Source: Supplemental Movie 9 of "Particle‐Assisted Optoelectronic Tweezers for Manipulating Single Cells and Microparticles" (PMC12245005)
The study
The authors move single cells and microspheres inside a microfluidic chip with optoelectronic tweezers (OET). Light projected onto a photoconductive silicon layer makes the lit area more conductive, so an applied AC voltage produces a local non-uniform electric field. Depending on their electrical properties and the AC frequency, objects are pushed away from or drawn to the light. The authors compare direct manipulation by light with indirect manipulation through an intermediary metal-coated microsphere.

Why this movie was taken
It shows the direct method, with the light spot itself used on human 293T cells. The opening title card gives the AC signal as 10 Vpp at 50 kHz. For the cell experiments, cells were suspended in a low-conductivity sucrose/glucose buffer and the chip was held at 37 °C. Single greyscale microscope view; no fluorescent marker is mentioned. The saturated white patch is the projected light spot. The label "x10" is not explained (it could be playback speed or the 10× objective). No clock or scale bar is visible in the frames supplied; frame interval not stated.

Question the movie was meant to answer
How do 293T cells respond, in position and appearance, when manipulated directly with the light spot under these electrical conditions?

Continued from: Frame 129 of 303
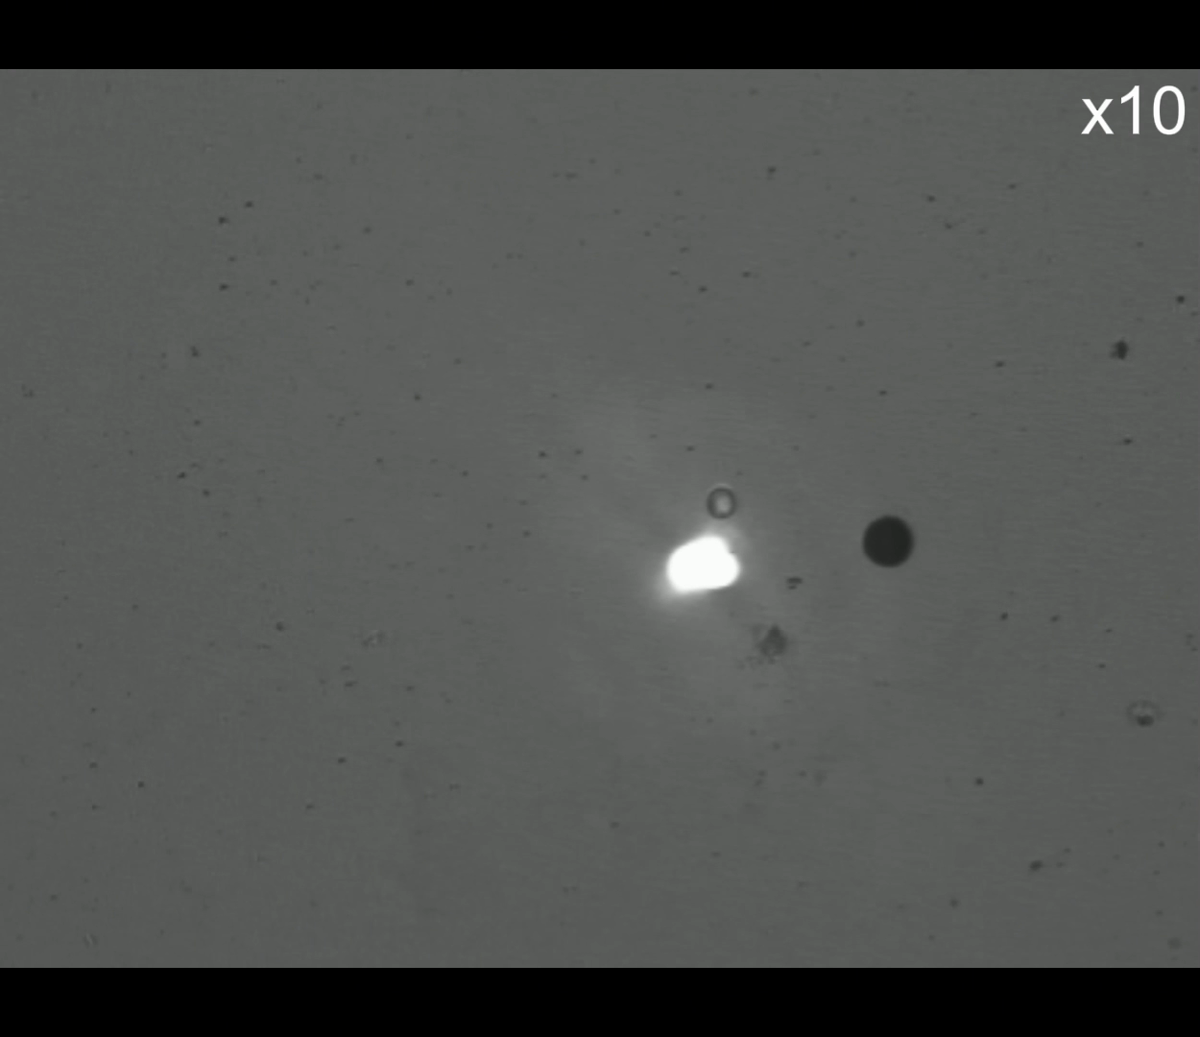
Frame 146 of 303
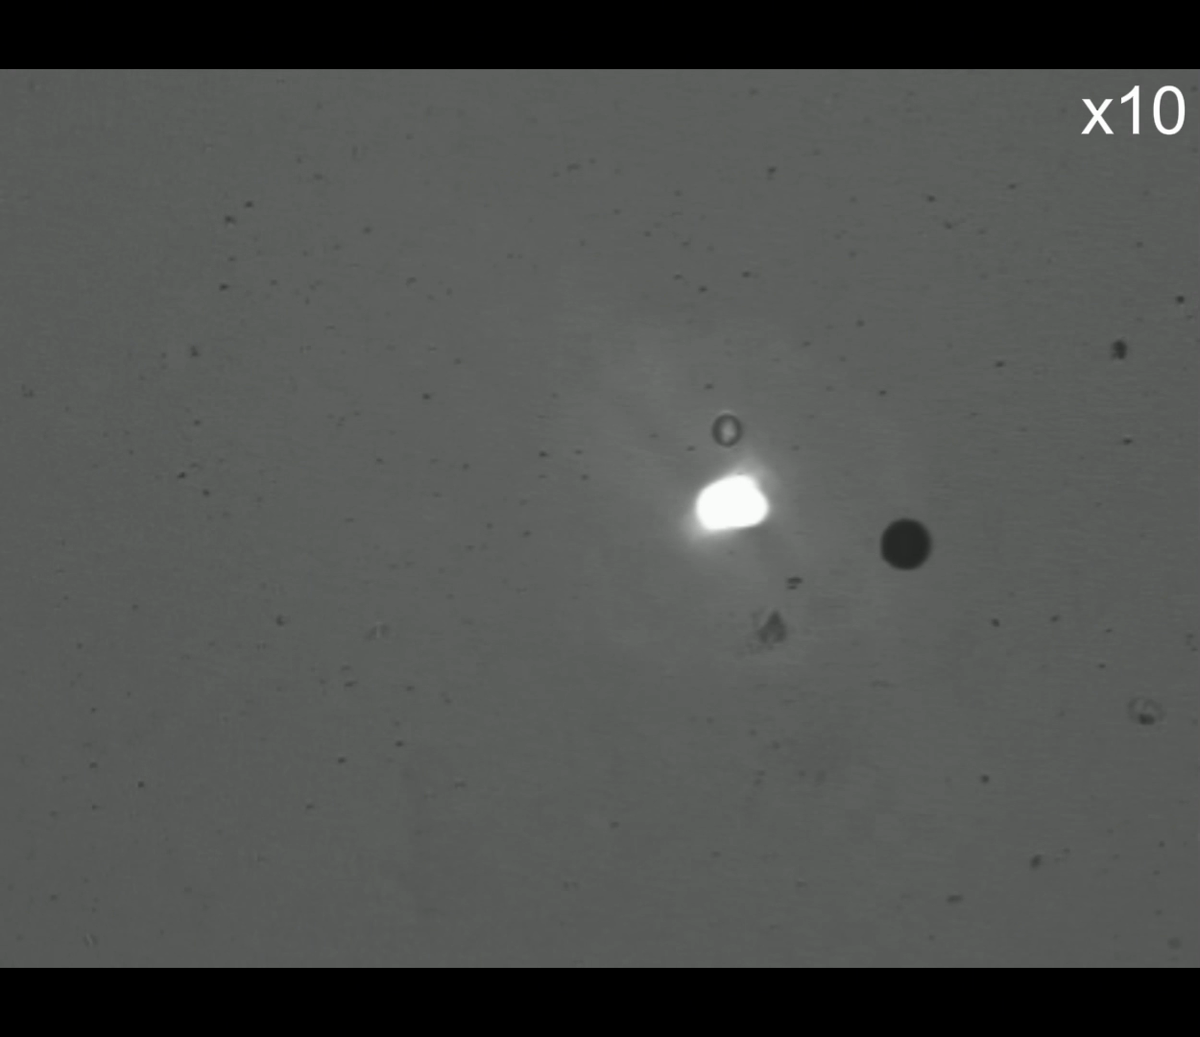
The 293T cell is now being herded at a nearly steady pace. It travels just over two cell diameters almost straight ahead of the light, with a gap of roughly half to one cell diameter that widens only slightly. In a fluid where drag dominates, this near-constant standoff means the cell settles where field repulsion balances drag at the pace the light is driven, so the force can steer it without the light overtaking it. Its slight sideways motion fits the spot coming to lie directly behind it.

The smudge keeps creeping toward the retreating light, by about four tenths of a cell diameter, opposite to the microsphere, which edges away. Local flow or a different polarisability could explain that; either way, not everything is repelled.

The rim and refractile centre persist without swelling or fading, so the cell is still not visibly lysed despite continued membrane loading. At this distance, the induced voltage may be too low to cause lasting rupture, but silent leakage remains possible.

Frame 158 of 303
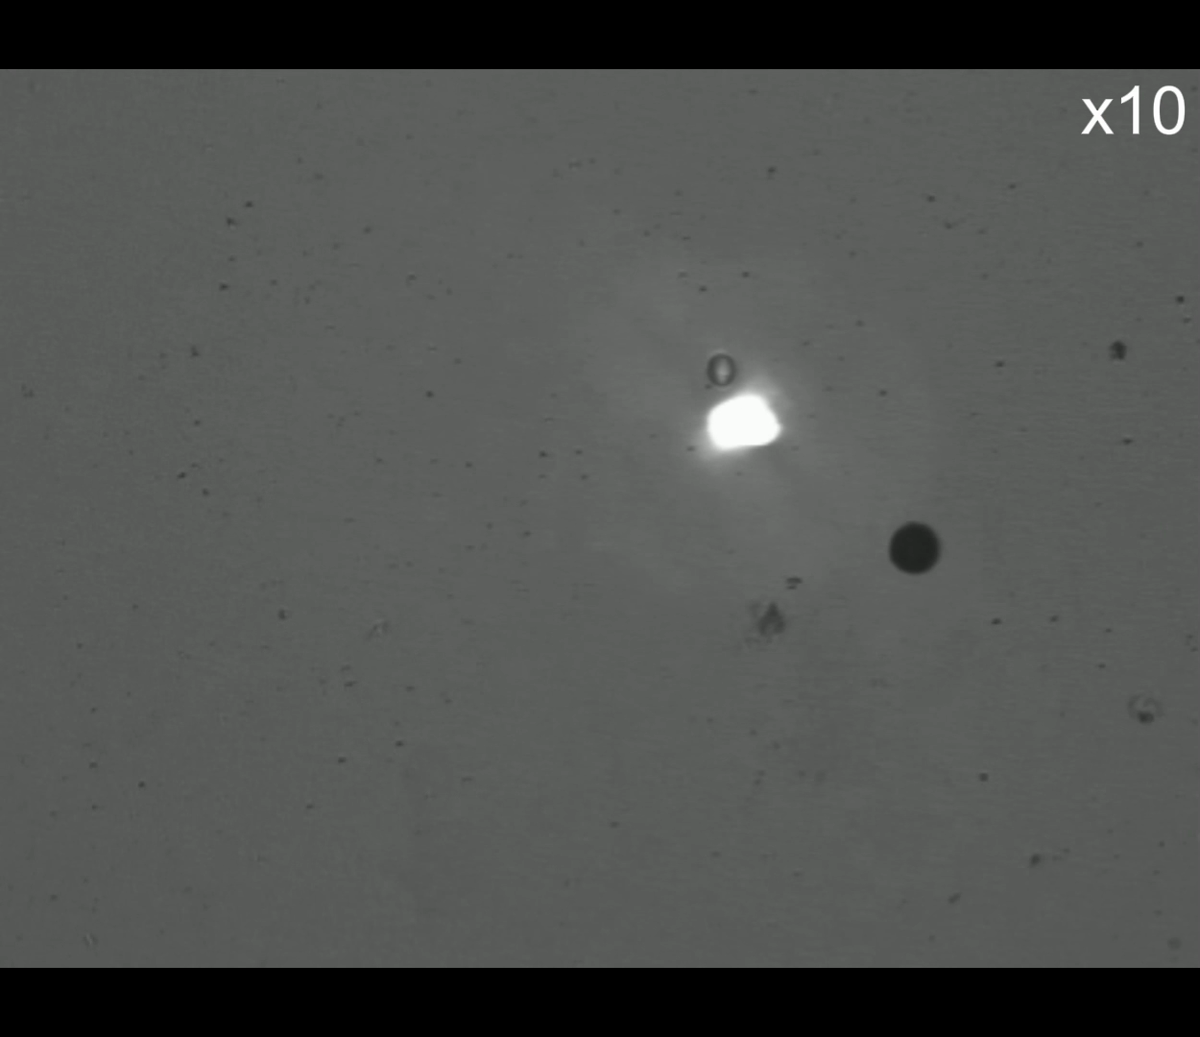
The 293T cell is still repelled, but the light is catching up. The cell travels about two of its own diameters while the spot moves farther, so the gap shrinks from most of a cell diameter to roughly a third. The earlier near-constant standoff was therefore only a balance at that pace: a faster spot has to come closer before repulsion can match the extra drag. Late in the run the spot shifts to one flank and the cell veers the opposite way, again as expected of negative dielectrophoresis.

The cell passes a small dark speck that stays in place. If that speck is loose, this argues against local flow carrying the cell, but it may be stuck. The speck was there beforehand, so its contact with the rim is not a bleb or escaping contents.

The closer approach probably raises the voltage across the membrane. The bright centre looks slimmer, perhaps through rotation or focus, but the dark rim persists without swelling or fading, so no lysis is visible.

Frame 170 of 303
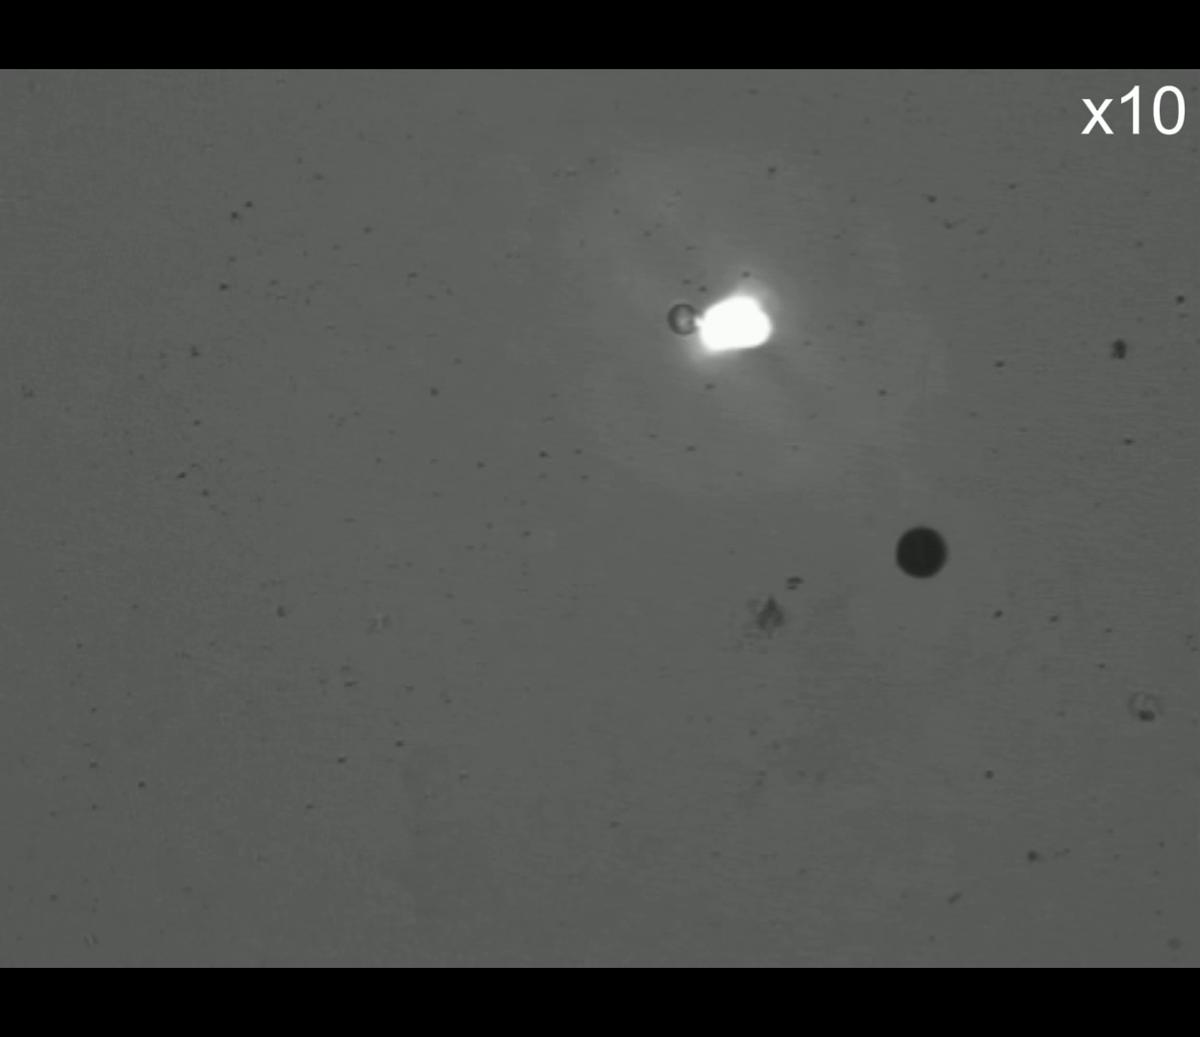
The 293T cell is driven about two of its own diameters along a turning path, and ends the interval in its closest encounter with the light so far. At first it stays ahead of the spot, turning away toward the flank opposite the light while the gap grows from less than half to nearly a whole cell diameter, again as negative dielectrophoresis predicts. Then the light makes a large, quick jump alongside. The cell moves on only at its usual pace, and the spot's glare reaches its rim. Viscous drag probably prevents the cell from clearing such a fast approach, so repulsion steers it but does not guarantee protection from strong fields.

The membrane facing the light is now probably loaded most heavily. The cell nevertheless keeps its optical contrast: the rim away from the glare is as dark as before, the centre is no dimmer, and the outline is no wider. The bright point where it meets the spot is most simply light refracted through the cell. There is no sign of lysis at this contact, although small, resealing pores would be invisible here.

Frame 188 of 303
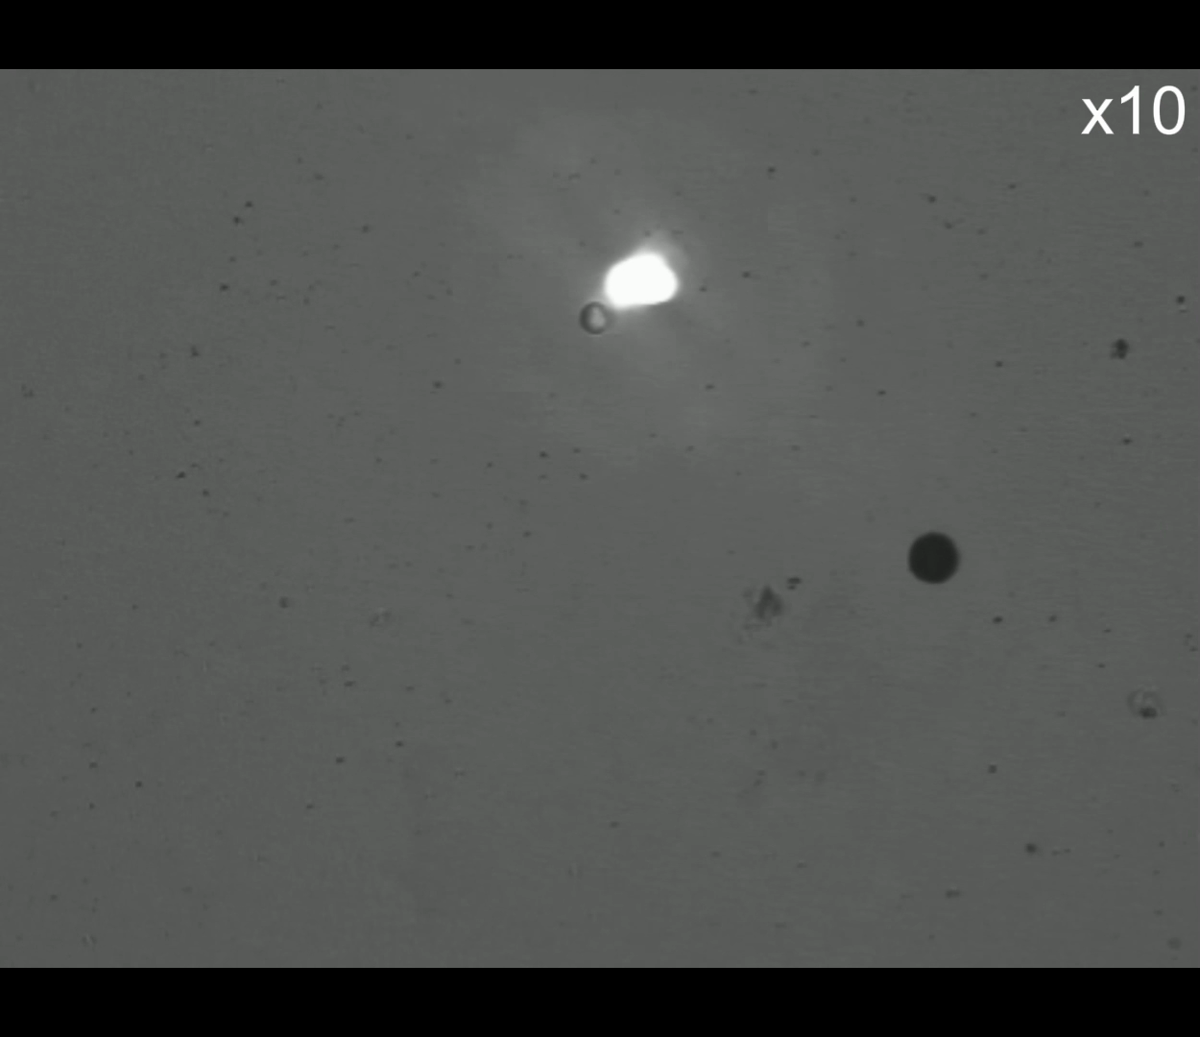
The 293T cell keeps retreating after its contact with the light and carries no lasting mark from it. As the gap reopens to about two-thirds of a cell diameter, the dark rim is complete all the way round, the refractile centre is as bright as during the earlier herding, and the outline has not widened. A cell that had lost much of its protein or taken up much water should not look this way, so its membrane was probably not grossly broken. Brief, resealing pores remain possible.

The cell travels almost three of its own diameters, nearly straight and at a fairly even average pace, although the light advances in uneven steps and twice comes close again. Its speed therefore does not follow the gap as tightly as I suggested earlier; drag may be averaging several brief pushes between views, or local flow may contribute.

At the end the light swings around to a new flank and nearly touches the rim. The cell begins to shift slightly the opposite way, again consistent with negative dielectrophoresis, while its membrane is probably heavily loaded once more.

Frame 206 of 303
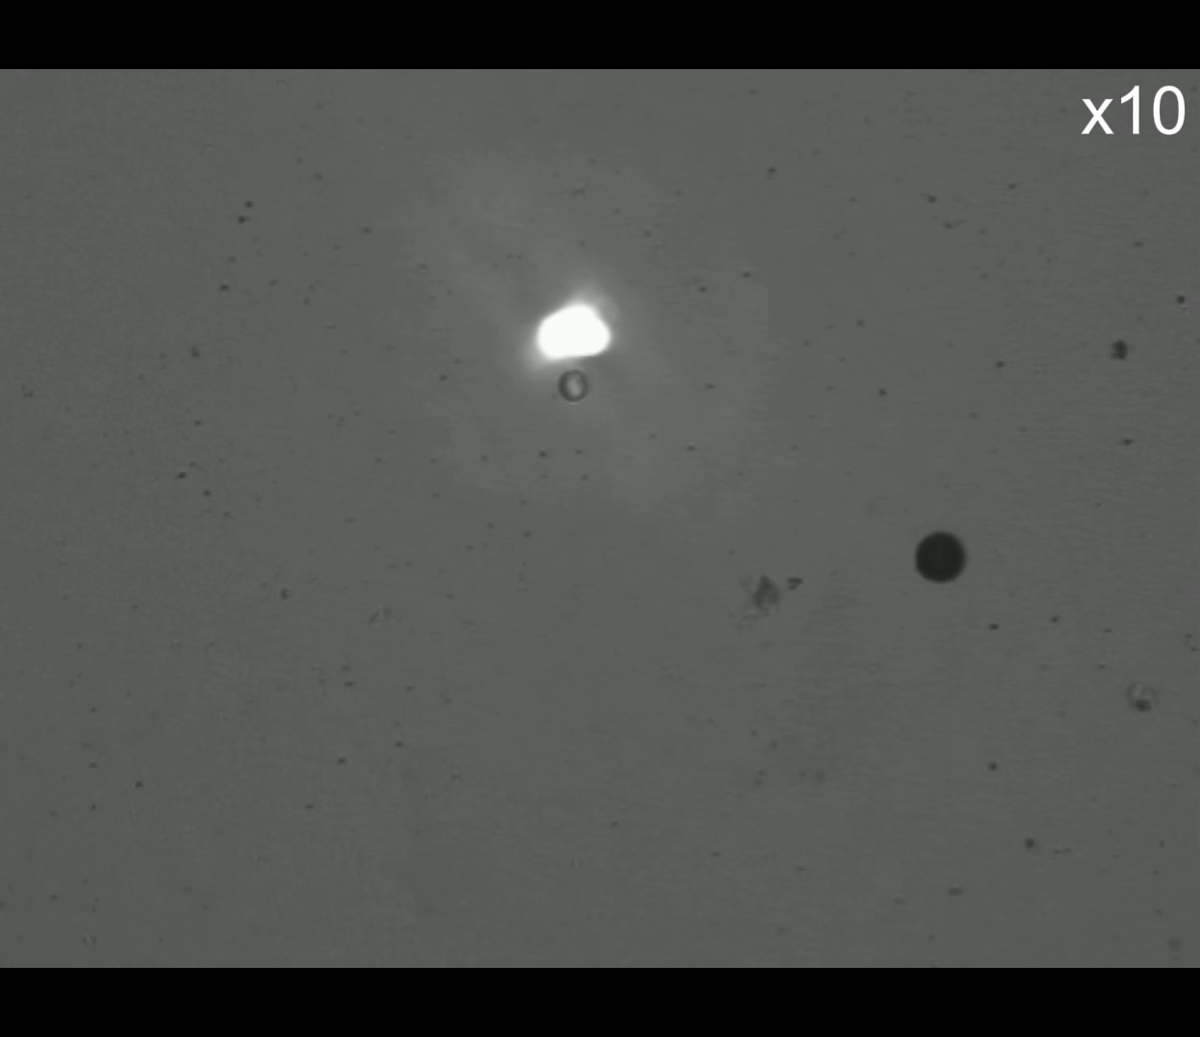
The 293T cell is again herded by field repulsion, covering a little over two of its own diameters at an even pace. It first retreats diagonally while the light sits on its upper flank. As the spot swings in directly behind, the sideways motion dies away and the cell runs straight ahead. This turning is what negative dielectrophoresis predicts. After the near-contact, the gap reopens to roughly a third to a half of a cell diameter and then changes little, so repulsion and viscous drag are probably balanced again, at closer range than in the earlier steady run.

The membrane has probably stayed heavily loaded throughout. The bright centre is narrower, perhaps because the cell has rotated or lies differently to the light, but away from the glare it is as bright as in the earlier herding. The rim is sharp and the cell is not swollen, so lysis is still not visible.

The smudge creeps slightly toward the light while the microsphere moves away; different polarisability or local flow could explain this. The distant mottled object also shifts, but it has drifted slowly this way ever since it came into view, wherever the light was, so it says little about the field.

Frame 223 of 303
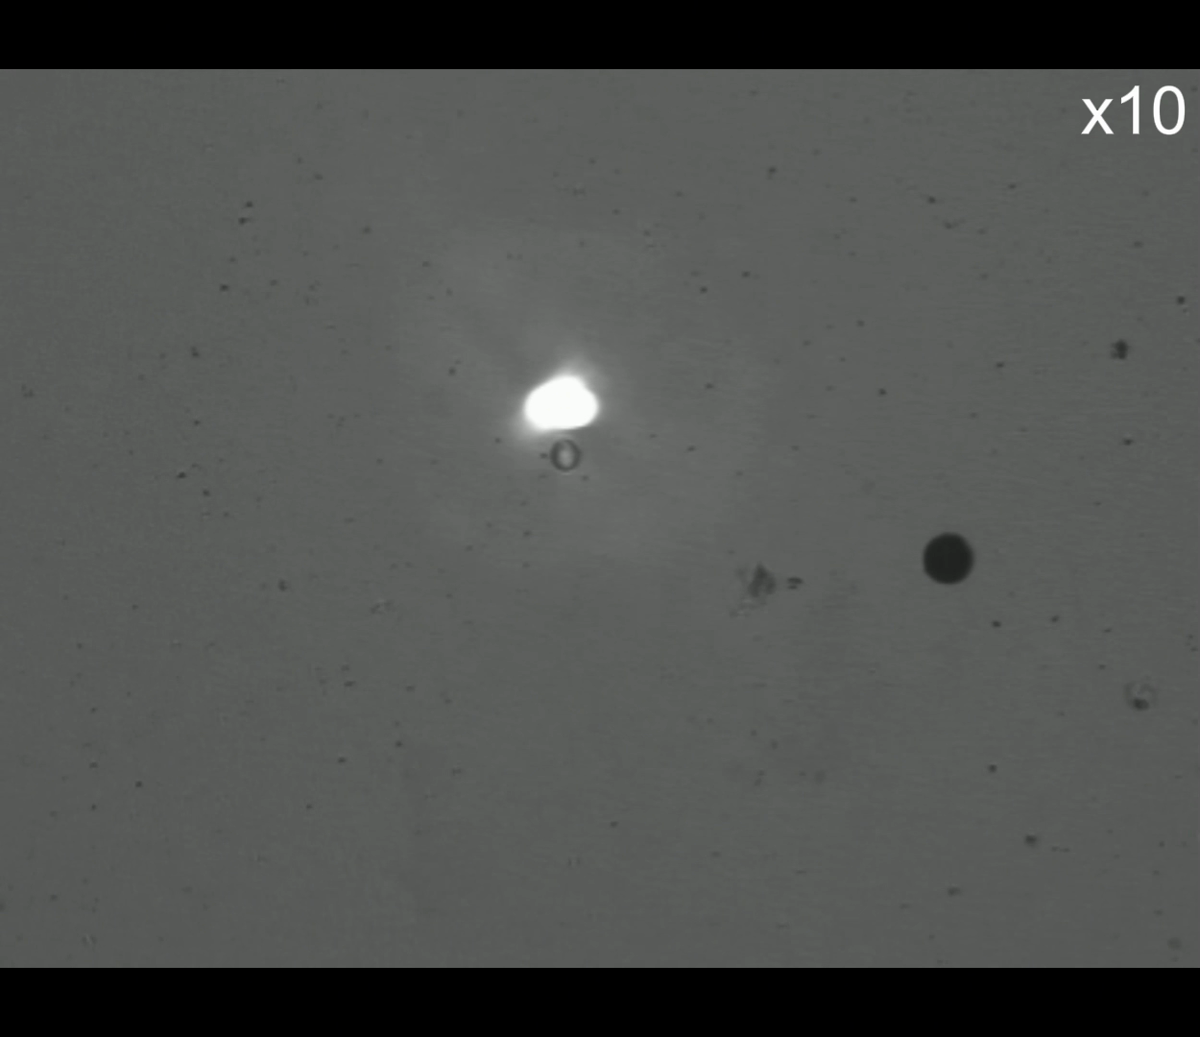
The 293T cell keeps moving away even while the light stands almost still, so the push comes from the standing field gradient and does not need the spot to be moving. The light first closes from about a third of a cell diameter to touching the rim, then pauses. The cell continues straight on, slowing modestly as the gap reopens, then speeds up slightly when the light resumes, covering just over two diameters in all. At this scale drag stops coasting almost at once, so a force must still be acting. Negative dielectrophoresis remains the best explanation. Specks that the cell passes stay put, but they may be stuck, so local flow is not excluded.

At contact the membrane was probably heavily loaded again, yet the dark rim and slim bright centre persist afterwards, without swelling or fading. Either the bilayer withstood it or any pores were small or resealed; there is still no visible lysis.

